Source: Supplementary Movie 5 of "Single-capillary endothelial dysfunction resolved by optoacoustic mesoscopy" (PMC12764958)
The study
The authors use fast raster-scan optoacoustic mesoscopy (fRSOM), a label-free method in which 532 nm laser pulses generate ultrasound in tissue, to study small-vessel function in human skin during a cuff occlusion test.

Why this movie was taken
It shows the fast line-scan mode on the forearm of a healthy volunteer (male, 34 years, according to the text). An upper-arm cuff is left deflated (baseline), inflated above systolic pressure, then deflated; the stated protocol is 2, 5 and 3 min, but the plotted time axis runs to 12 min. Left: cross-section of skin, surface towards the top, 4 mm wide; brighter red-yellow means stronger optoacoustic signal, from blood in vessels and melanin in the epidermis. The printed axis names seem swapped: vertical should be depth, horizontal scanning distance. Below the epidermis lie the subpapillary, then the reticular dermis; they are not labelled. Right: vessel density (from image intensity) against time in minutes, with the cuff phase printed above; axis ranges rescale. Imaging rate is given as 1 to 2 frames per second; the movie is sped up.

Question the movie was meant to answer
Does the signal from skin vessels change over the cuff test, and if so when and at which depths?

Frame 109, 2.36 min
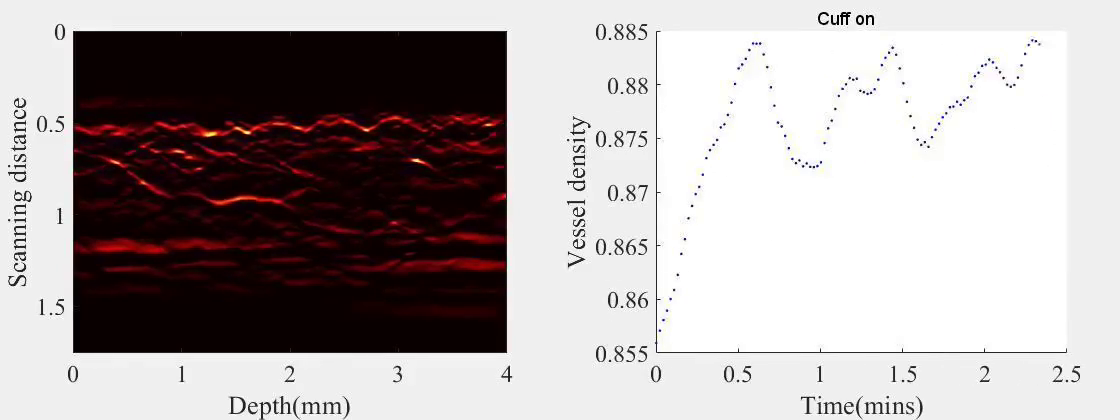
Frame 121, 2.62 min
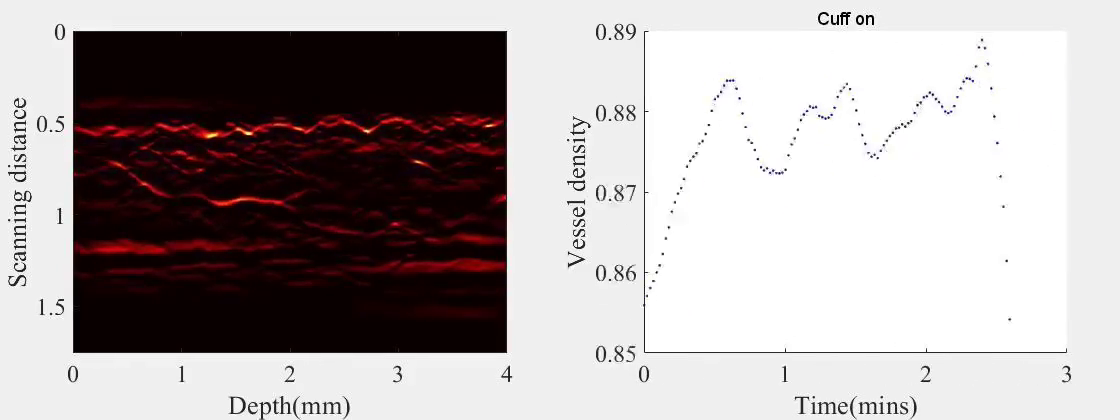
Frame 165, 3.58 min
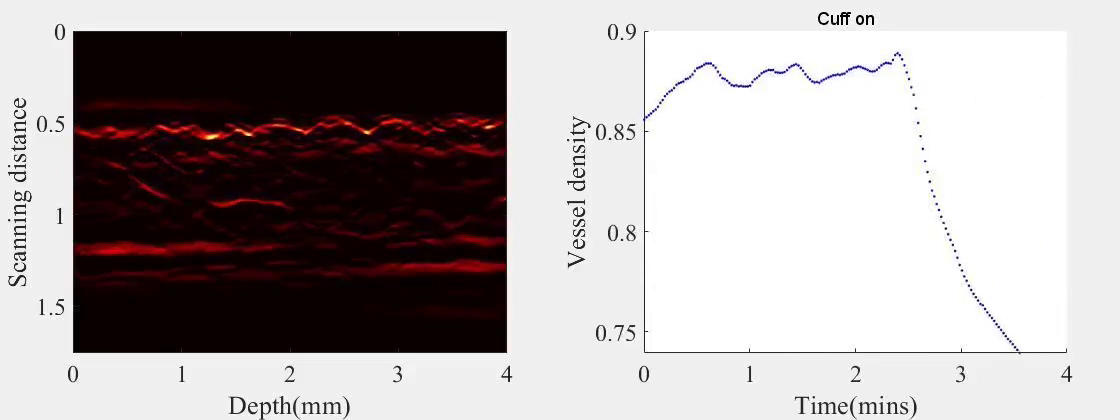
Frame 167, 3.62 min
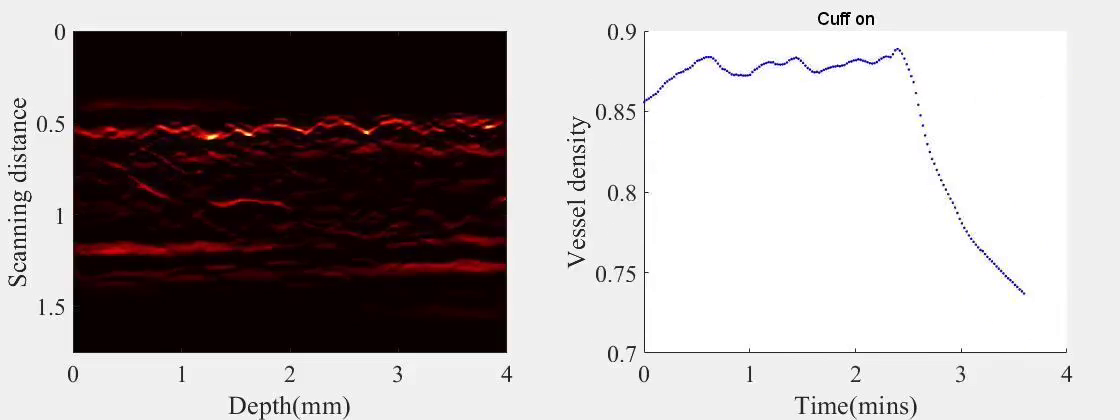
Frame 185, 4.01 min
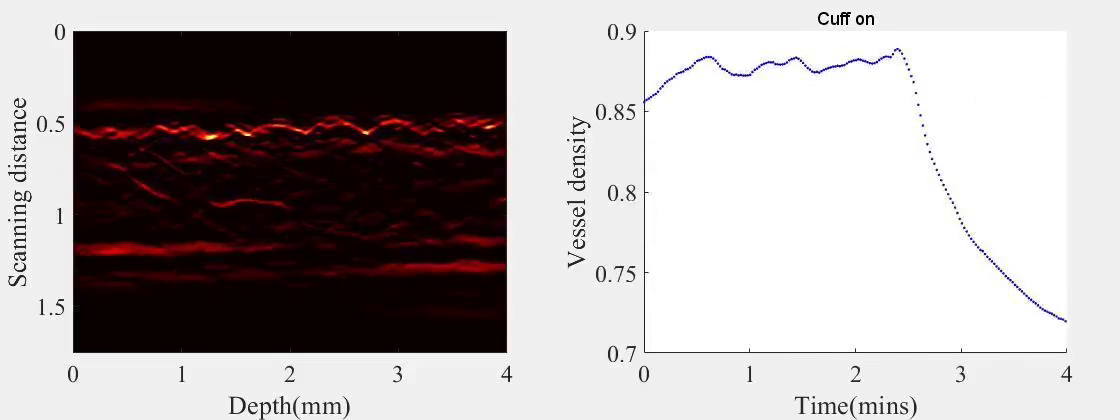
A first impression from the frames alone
The vessel that empties most overshoots least: depth ranking reverses between ischaemia and hyperaemia. Seen in the frames and measured in the notes: upper-dermal vessels reach half their loss by about 2.7 min and keep half to three-quarters of resting signal relative to the epidermis. The lengthwise reticular segment reaches half its loss only by about 3.4 min, yet ends near one third. After release it overshoots by only about 13% and is back near rest by 11.6 min, while upper vessels reach about 45-100% above rest and stay raised. One common dilation or one common pressure change would not easily give opposite rankings. Inference: the deep vessel may already be near its distended limit at rest, or be a feeding or draining conduit that collapses when unloaded, while subpapillary venules have spare capacity to store blood. Loss of alignment with this single vessel, or optical shadowing, could produce part of the pattern.

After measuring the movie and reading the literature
Deep skin vessels brighten less after cuff release
After a cuff is released, the deep vessels traced in this forearm section show little or no brightening beyond rest while the shallow ones brighten clearly, but the shallow ones had emptied just as far, so the claimed reversal of ranking is not there.

When the upper arm is cuffed, the skin's vessels drain; on release they refill, some beyond rest. The first reader saw a reversal with depth: the deep lengthwise vessel empties most yet overshoots least. Only the second half holds, and some tests that could have explained it came out against me.

The deep vessel itself was measured correctly. It loses half its drop by 3.4 min, ends near one third and peaks about 11% above rest. The movie's brightness scale shifts, however, so I turned to Supplementary Movie 1, the unreconstructed signals of what is, from anatomy and drift, the same section. There, four of four superficial vessels rise clearly above rest after release and none of four deep ones does. Their losses overlap: 0.27-0.51 of rest retained in the superficial vessels, 0.26-0.62 in the deep. The shallow vessels empty sooner and about as far. In the main movie only the strip just under the epidermis keeps 0.7 of its signal, possibly because clutter lies there. So there are no opposite rankings to explain.

Two deep boxes in the reconstructed movie do overshoot, to 1.35 and 1.76, so depth alone is not a firm rule.

The cause is untested. I first thought the deep vessel dilates without brightening. With a bootstrap and noise control, its widening is not distinct from none (1.16, interval 0.98-1.23), and a superficial vessel widens too. Shading by refilled upper vessels predicts that deep signals fall when shallow ones rise. Levels do so in five of five vessels, but step-by-step changes go the other way in five of five. What survives is narrowing of the pulse during ischaemia in two of four deep vessels and none of four superficial ones. That is compatible with partial collapse, but says nothing about a limit on distension.

The paper already holds the main pattern. It states that superficial capillaries respond earlier and deep vessels peak sooner. Fig. 3o plots a small superficial vessel doubling beside a larger deep one rising about 15%, with similar losses; Fig. 2g and 2h point the same way. But its layer averages do not: in Fig. 3m the reticular layer overshoots more, and ten non-smokers show no layer difference. An MSOT study, the nearest outside work I opened, also found superficial vessels collapsing first.

What is left is a vessel count in one section of one person, with weak support from other recordings. Fixed-scale raw data with a fluence model and several volunteers would be needed before reading any wall mechanics into it.

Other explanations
1. Reader's reading, deep vessel near its distended limit or a collapsing conduit (about 15%). For: slow loss, hardly any overshoot; pulse narrows in ischaemia to 0.75 [0.72-0.79] v 0.98 expected from noise, and far-right to 0.76 v 0.94 (2 of 4 deep vessels; the other two match or are not distinct from noise; 0 of 4 superficial), compatible with partial collapse. Against: no opposite ranking to explain. Hyperaemic width 1.16 [0.98-1.23] includes no change, so a limit is neither shown nor excluded.
2. Optical shading by refilled upper vessels (about 15% as main cause). For: level correlations with the superficial mean after release are negative in 5 of 5 (-0.15 to -0.76); in the 3D movie hyperaemic level falls with depth. Against: first-difference correlations are positive in 5 of 5 (0.15 to 0.46), so levels may merely share opposite trends; shading gives no lag.
3. Amplitude saturation in larger vessels (about 30% as a contributor). Established physics makes it plausible; no test here. The width test does not establish it.
4. Leaving the scan plane (about 10%). Against: the vessel moves with the epidermis (-3.5 v -3.8 px), all four parts dim to 0.33-0.44, and it returns. Elevational motion cannot be tested.
5. Display scaling: real, but cannot reorder vessels within a frame. Clutter under the epidermis probably explains the strip that 'keeps' 0.70; not proven.

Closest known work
Nearest: PMC12764958 (source, opened). Same test; earlier superficial response and unequal vessel overshoot are stated or plotted (Figs 2g, 2h, 3o). Left over: a count of vessels, 4 of 4 superficial v 0 of 4 deep overshooting in the raw movie; a re-measurement, not a new phenomenon.
PMC9605317 (opened, passages): MSOT of forearm reactive hyperaemia, 10 people; superficial small vessels collapse at once, deeper ones show stasis. Same depth split; its deep plexus is 2-6 mm down and gains blood.
PMC11624498 (opened, passages): RSOM of this test in carotid disease; no layer split in the passages read.
PMC13415847 (opened, passages): two-wavelength RSOM with cuff and arteriole/venule separation; no depth-ranked overshoot in the passages read.
PMC8238964: not opened.

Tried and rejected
Deep-specific widening in hyperaemia (my first draft): rejected. In a check the lengthwise interval is 0.98-1.23; widening clears 1 in 1 of 4 deep (far-right 1.12 [1.03-1.20]), 1 of 4 superficial (right arc 1.10 [1.09-1.12]) and the oblique vessel (1.10), while one superficial vessel narrows (0.95).
Shading from level correlations: not upheld, first differences have the opposite sign in 5 of 5.
'Superficial vessels lose more': narrowed to 'as far', because retained fractions overlap.
First crop included the white axis edge, spoiling the per-frame maximum test.
Fixed-depth band as reference: higher hyperaemic values, same order.
Overshoot v baseline brightness: rho +0.05 or -0.63 depending on how pieces were chosen, selection bias.
Movie 2: epidermal reference rises about 25% in ischaemia.
Seven literature searches; 29, 30, 35, 36 and 37 gave no closer opened paper.

